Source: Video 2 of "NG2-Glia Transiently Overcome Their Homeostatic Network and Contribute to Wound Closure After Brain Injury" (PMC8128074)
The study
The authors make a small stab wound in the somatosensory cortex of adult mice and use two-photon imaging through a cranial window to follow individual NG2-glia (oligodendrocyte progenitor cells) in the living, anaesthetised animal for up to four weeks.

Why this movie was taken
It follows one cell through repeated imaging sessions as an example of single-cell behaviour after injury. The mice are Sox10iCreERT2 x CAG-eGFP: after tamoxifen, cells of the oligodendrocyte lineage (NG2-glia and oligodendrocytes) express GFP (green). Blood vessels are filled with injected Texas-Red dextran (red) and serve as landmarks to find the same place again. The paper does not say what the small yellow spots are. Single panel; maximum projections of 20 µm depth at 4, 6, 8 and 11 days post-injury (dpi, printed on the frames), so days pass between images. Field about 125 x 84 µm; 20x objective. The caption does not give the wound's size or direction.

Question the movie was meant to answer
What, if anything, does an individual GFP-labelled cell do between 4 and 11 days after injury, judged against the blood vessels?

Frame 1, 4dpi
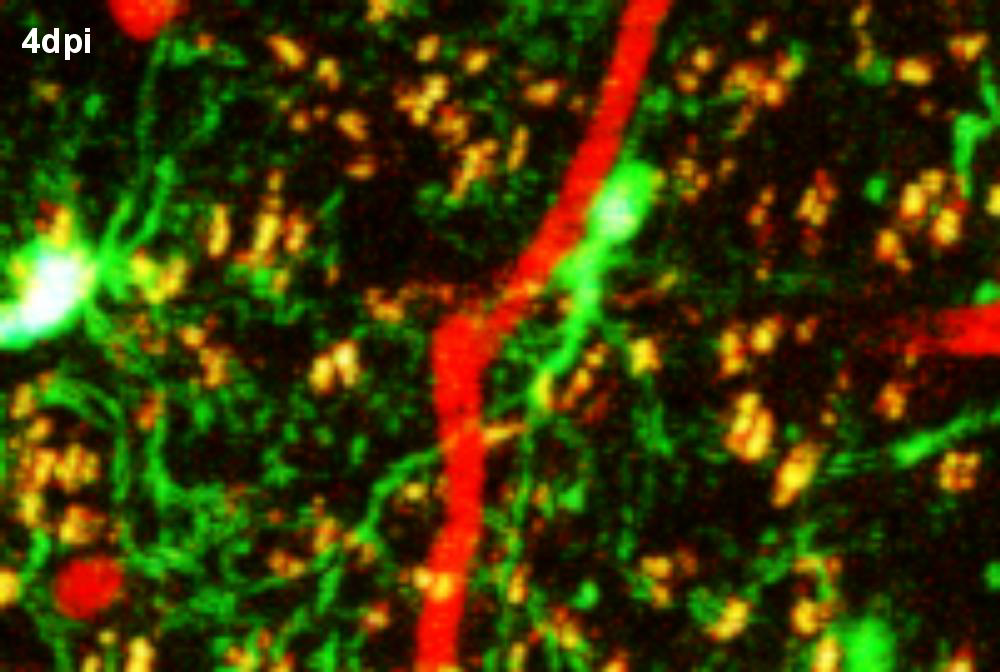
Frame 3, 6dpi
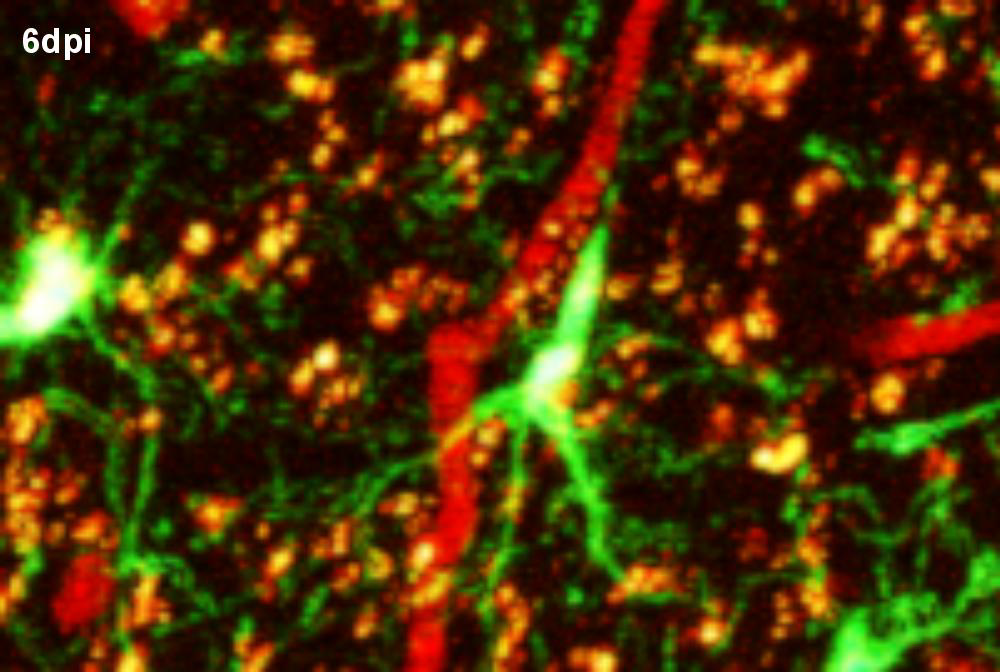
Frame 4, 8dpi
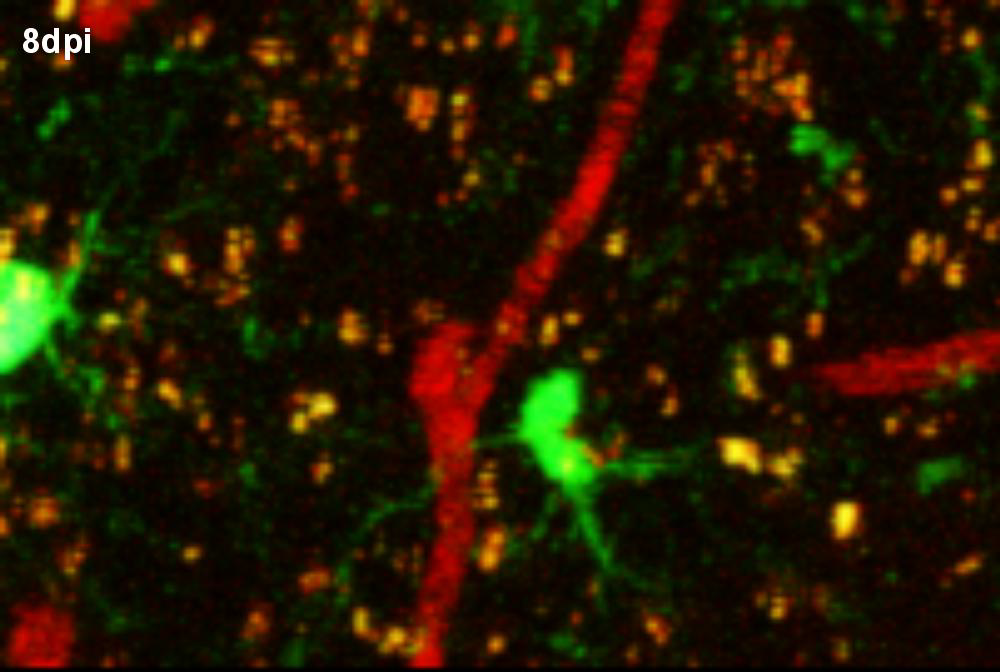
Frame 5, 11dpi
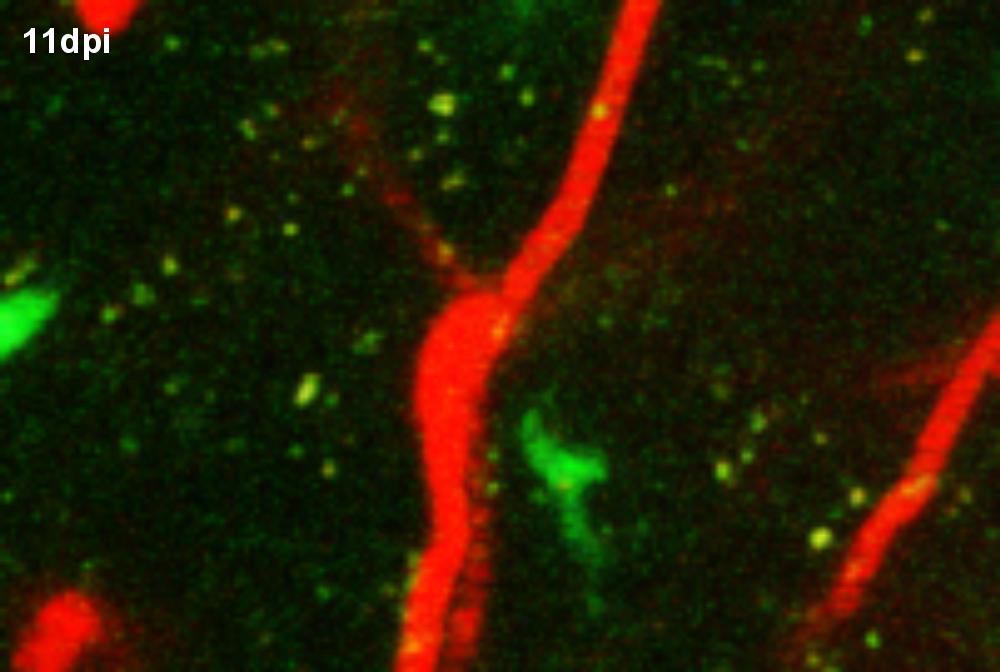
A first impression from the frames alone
The cell body moves into an arbor that is already in place, and one vessel-crossing branch persists throughout. Seen: at 4 dpi the stout process divides well ahead of the soma. At 6 dpi the soma, about 20 µm away, sits at that former branch point, and the branch crossing the vessel and another forward branch nearly coincide with their 4 dpi paths. A thinner version of the crossing branch remains at 8 dpi. Known: neurons can move by pulling the soma into an extended leading process. Inference: this lineage cell may translocate its soma through retained, possibly adhesive branches (one perhaps a perivascular contact) instead of remaking its arbor as it goes. That would be a specific migration mode, with the route set days earlier by branch geometry.

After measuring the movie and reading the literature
Glial cell body moves into its existing branches
In one glial progenitor cell followed after a small brain wound, the cell body moved about 20 micrometres along its own thick process to a fork that was already there between days 4 and 6, while two traced branches beyond the fork kept almost the same paths and a third appeared to be new.

What cannot be tested here comes first: with one cell, images two days apart and 20 µm projections, this movie cannot show that branches were continuously present, that one touches the vessel, that anything adheres or pulls, or that branch geometry sets the route. No other movie opened gives a clean repeat (0 of 4).

What is seen is a single step in one cell. At 4 dpi the cell body sits beside the vessel, with a stout process running to a fork. Beyond it, branch A crosses the vessel in projection and branch B runs downward. By 6 dpi, after vessel registration backed by puncta registration, the brightest part of the body has moved 19.9 µm (16 µm by centroid) and lies 4-5 µm from the old fork. The shaft has become the body, and a taper lies on the old shaft. A and B follow paths a median 0.67 and 0.35 µm from their earlier ones, beyond random placement (p=0.002 or lower), and A's best alignment is 0.5 µm from no shift.

The arbor is only partly conserved. Of three forward branches at 6 dpi, two were traced as already present; the third, C, has no clear precursor. At 8 dpi B is not detected. A is thinner and its position is uncertain by 2.5-2.9 µm. At 11 dpi no branch can be matched. "Throughout" is therefore too strong.

A control changes the meaning. The same test on six areas away from this cell finds three, including the arbor of the static cell, just as stable from 4 to 6 dpi. Retained branches need not be special adhesive guides; the soma may move through processes that ordinarily last two days. B, which does not cross the vessel, is kept as well as A over the step, so a vascular anchor is unsupported.

In Videos 4 and 5, one cell's soma moves about 25 µm with some branch overlap, and another moves only about 7 µm with its distal branch diverging.

The source paper calls this cell "migrating" and reports that orientation of polarised processes precedes migration direction. In the text and figures examined, including all six supplementary figures, it does not track branches. Process first, soma later is established in neurons, and soma propulsion in cultured progenitors. Hughes 2013 could not be checked.

Verdict: a measured single case of a known kind of movement, not evidence for a vessel-anchored mode. The deciding test is unprojected imaging every 15-60 min in many cells.

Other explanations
1. Branches withdrawn and regrown along the same tracks (about 12%). For: 48 h gap; arbor partly remade (C gained, B lost). Against: two branches from one fork matching to under 1 µm median; neighbouring arbors also stable. Not excluded.
2. Different cells at 4 and 6 dpi, or A/B belonging to a neighbour (about 5%). For: dense GFP background, 20 µm projection. Against: soma lost and gained on one axis, continuous shaft/taper, A and B join the cell on both days.
3. Drift or misregistration (about 2%). Against: vessels, puncta, static cell arbor and lower-left field all register within about 0.7 µm for 4->6 while the soma moves 16-20 µm.
4. Chance overlap (about 1%). Against: checks.
5. Within the main reading, a vessel-anchored branch as traction point (about 10%). For: A outlasts B to 8 dpi. Against: no depth information; B does not cross the vessel and is retained equally well at 6 dpi; static arbors are just as stable; A thins and its 8 dpi position is uncertain.

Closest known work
Nearest opened: PMC8128074 (source): same lineage, injury and cell; orientation of polarised processes precedes migration direction. Left as new: in 1 cell, individual branches measured in place while the soma enters the fork.
PMC3648797 (opened, passages): cultured oligodendrocyte progenitors show saltatory migration with frontal soma swelling before fast propulsion. Differs: culture, minutes, no retained branches shown in the passages read.
PMC11790904 (opened, passages): neurons extend the leading process, which determines the route, then translocate the soma, linked by membrane tension. Same two-step logic; differs: neurons, no retained branching arbor in the passages read.
PMC7642122 (opened, passages): interneurons branch the leading process, then propel the cell body in the selected direction. Differs: embryonic neurons, dynamic branches.
PMC7490296, PMC10069068 (abstracts only): two-step neuronal migration; progenitors migrating along vessels.
PMC3807738 (id from memory, believed Hughes 2013; not in the open collection): unchecked and could already contain this.

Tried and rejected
First trace script returned nothing, rerun as a check. B persisting to 8 dpi: rejected. C pre-existing at 4 dpi: not supported. Branch retention as special to the migrating cell: not supported, 3 of 6 control areas equally stable 4->6. Repeats in Video 4/5: not clean. Puncta registration weak after 6 dpi. Trace endpoints, fork and test areas were chosen by eye, so p-values are indicative.

